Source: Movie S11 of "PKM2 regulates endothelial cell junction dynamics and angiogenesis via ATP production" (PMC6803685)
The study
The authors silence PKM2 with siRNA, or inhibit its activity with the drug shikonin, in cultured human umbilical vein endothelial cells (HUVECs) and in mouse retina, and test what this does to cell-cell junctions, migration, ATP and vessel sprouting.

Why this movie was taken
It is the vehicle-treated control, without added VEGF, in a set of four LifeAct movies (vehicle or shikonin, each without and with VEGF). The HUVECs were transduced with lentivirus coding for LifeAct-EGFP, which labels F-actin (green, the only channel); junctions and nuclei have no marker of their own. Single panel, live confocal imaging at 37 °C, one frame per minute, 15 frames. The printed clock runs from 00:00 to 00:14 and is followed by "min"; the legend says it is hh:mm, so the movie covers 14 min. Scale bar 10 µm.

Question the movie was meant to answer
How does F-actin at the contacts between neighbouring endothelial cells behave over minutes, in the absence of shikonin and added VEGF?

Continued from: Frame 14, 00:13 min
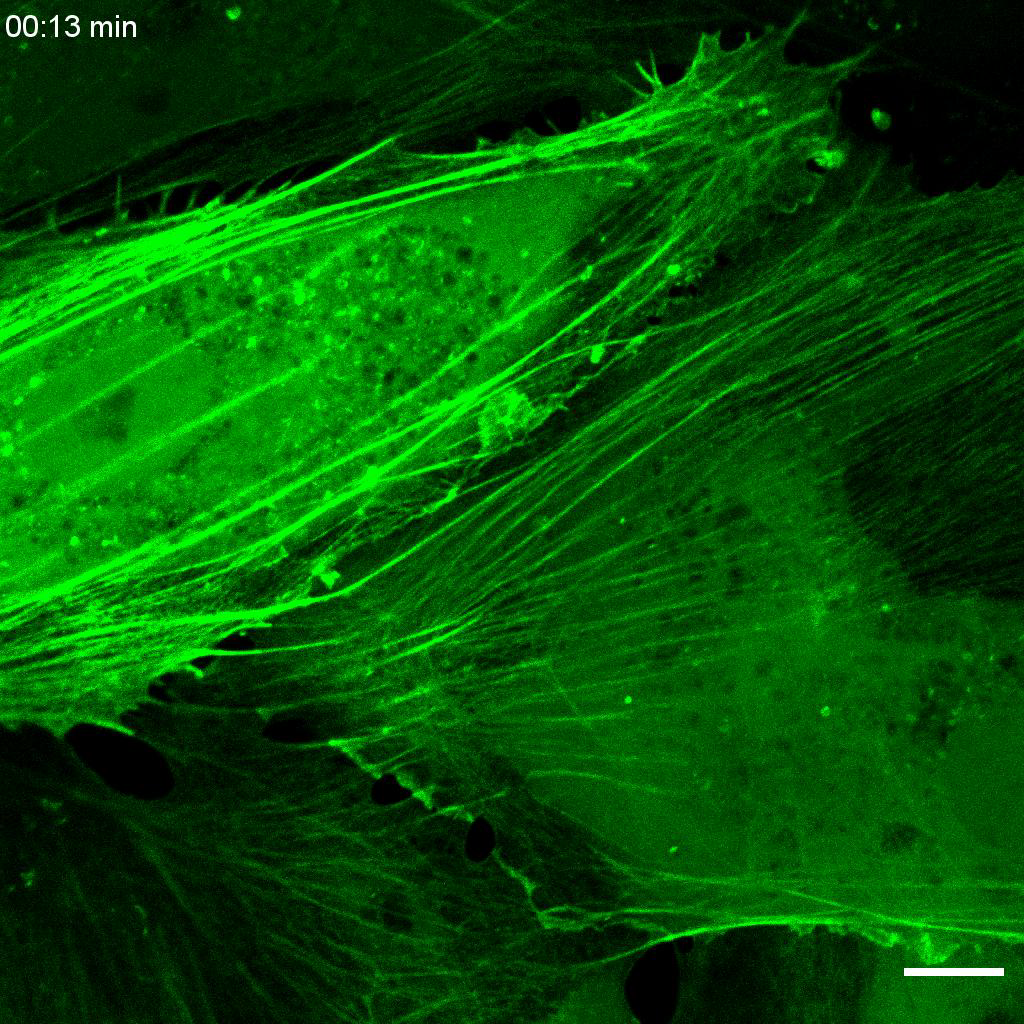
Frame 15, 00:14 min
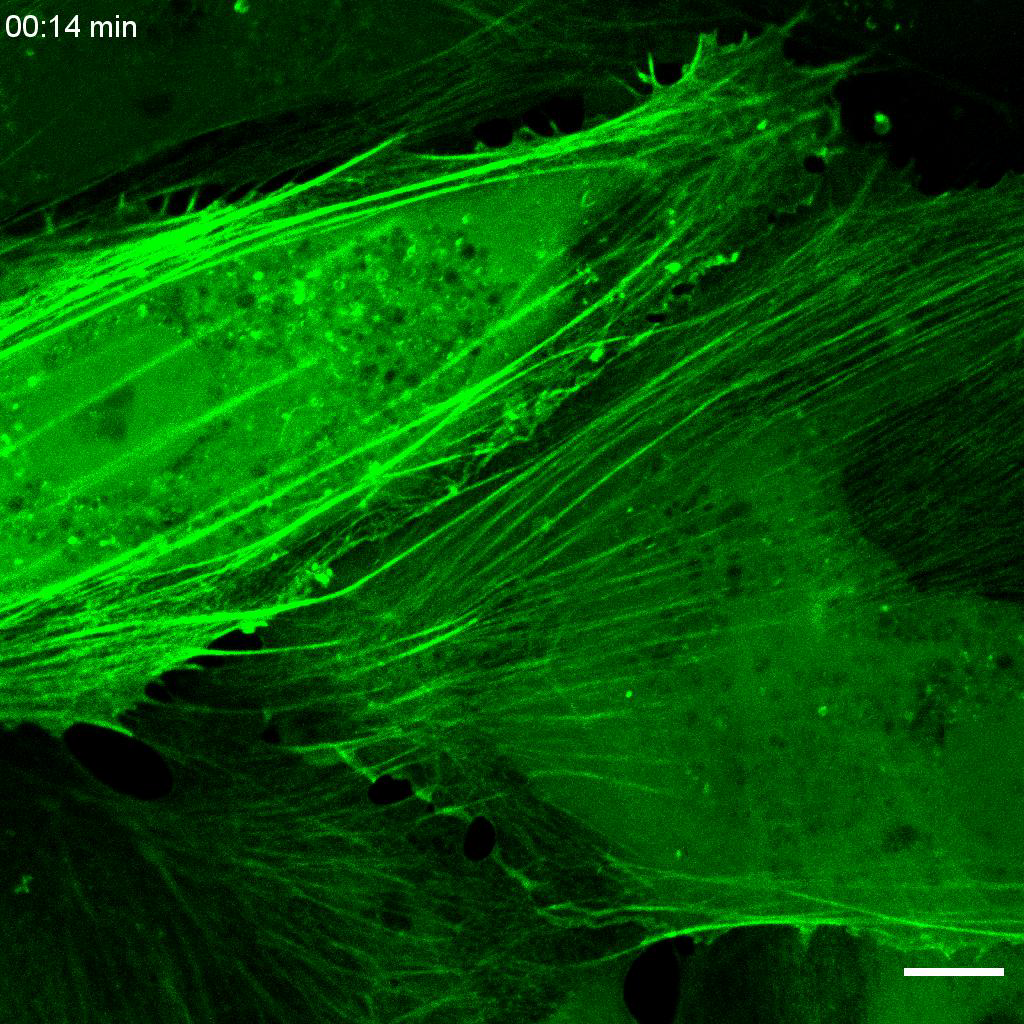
The bright cell dismantles both new ruffles within a minute, and neither leaves a lasting seal, while its serrated corner parts further. The folded patch midway along the long border breaks into lacy fragments, and the ruffle at the far end disappears, exposing a round opening about 2 µm wide. Its cover at 00:13 was therefore probably membrane lying over the hole rather than a new junction. Between these sites, a thin actin-rich ridge forms and hides one tiny hole, while two stay open.

At the corner, small holes join into a dark gap about 5 µm long, and the gap between the taut fibres nearly doubles. Close by, the three-cell gap shrinks from about 5 µm to 2 µm as faint membrane refills it, its second partial closure. Gaps on the bright cell's opposite margin become larger and rounder, and the lower cell's ruffle patch collapses to short spikes.

Over 14 minutes, these control cells kept their stress-fibre direction, although single fibres shifted, while edge actin turned over in one- to two-minute bursts. The large gap grew by about a quarter and the gap outside the lower cell's bundle nearly tripled. Repeated protrusion repairs some contacts for a time, but this movie alone cannot show what PKM2 contributes.

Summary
These endothelial cells hold a monolayer in which contractile bundles probably pull on contacts while short-lived, probably Arp2/3-driven protrusions keep covering weak spots. Stress fibres keep their direction from 00:00 to 00:14, although single fibres shift, whereas LifeAct-labelled actin at the margins assembles and disappears within one to two minutes. The bright cell ruffles repeatedly along its long border (00:02, 00:06, 00:08, 00:10, 00:13), but each ruffle collapses. The round opening at the far end is nearly covered at 00:13 and exposed again at 00:14. The three-cell gap opens by 00:02, is almost refilled at 00:07, lengthens by 00:11 and shrinks again by 00:14. A small gap beside the large one closes by 00:06. The large gap stays about 39 µm² until 00:08, then grows to about 49 µm². The gap outside the lower dim cell's edge bundle grows almost throughout, from about 13 to at least 35 µm². Of the two gaps between the dimmer cells, one grows and then shrinks while the other roughly doubles. At the bright cell's serrated corner and opposite margin, the edge draws back between thin strands and gaps enlarge, most clearly between 00:08 and 00:14. The cells therefore combine lasting tension with local, mostly temporary repair, and several contacts lose ground.

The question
Under vehicle without added VEGF, F-actin at contacts is highly dynamic beside persistent stress fibres. Ruffles, spikes and lacy networks turn over within minutes, and small gaps open, narrow and reopen. The ruffles fit junction-associated intermittent lamellipodia, Arp2/3-driven sheets that in HUVECs overlap the neighbour, form VE-cadherin plaques and can close gaps [PMC5738342, PMC7815704]. The movie answers the question partly. Ruffle turnover is clear at 00:02–00:03, 00:05–00:08 and 00:12–00:14; gap cycling is clear at the three-cell contact (00:02, 00:07, 00:11, 00:14); margin retraction is clear when 00:00, 00:08 and 00:14 are compared. Without a junction marker, sealing cannot be told from overlapping membrane, and one-minute sampling may miss faster events. One field from 14 minutes cannot define typical control behaviour. The companion movie with VEGF appears to show the same cells with much larger ruffles, so the bursts here look like a modest baseline; the effect of shikonin cannot be read from this movie.

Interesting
First, the large gap elongates from about 9 to 12 µm, moves about 4.5 µm along the bright cell's edge by 00:14 and does not close, while the small gap ahead of it seals. One side may adhere while the other detaches, so the hole travels. I am confident of the movement but not of the mechanism; VE-cadherin and traction-force imaging could test it.

Second, the lower dim cell raises a row of ruffles outside its thick edge bundle around 00:09–00:11, then loses most of them, while the gap next to the same bundle nearly triples. A local Rac burst might act beside a contractile cable without reaching the gap. The ruffling and gap growth are clear, the signalling a guess; a Rac biosensor with a myosin reporter, or Arp2/3 inhibition, would test it.

Third, the bright cell holds many dark, round bodies beside bright LifeAct spots near its nucleus. They could be macropinosomes formed by ruffles, other vacuoles or lipid droplets. Their presence is clear, their identity uncertain, and no uptake is seen. Fluorescent dextran and a neutral-lipid dye would distinguish these.

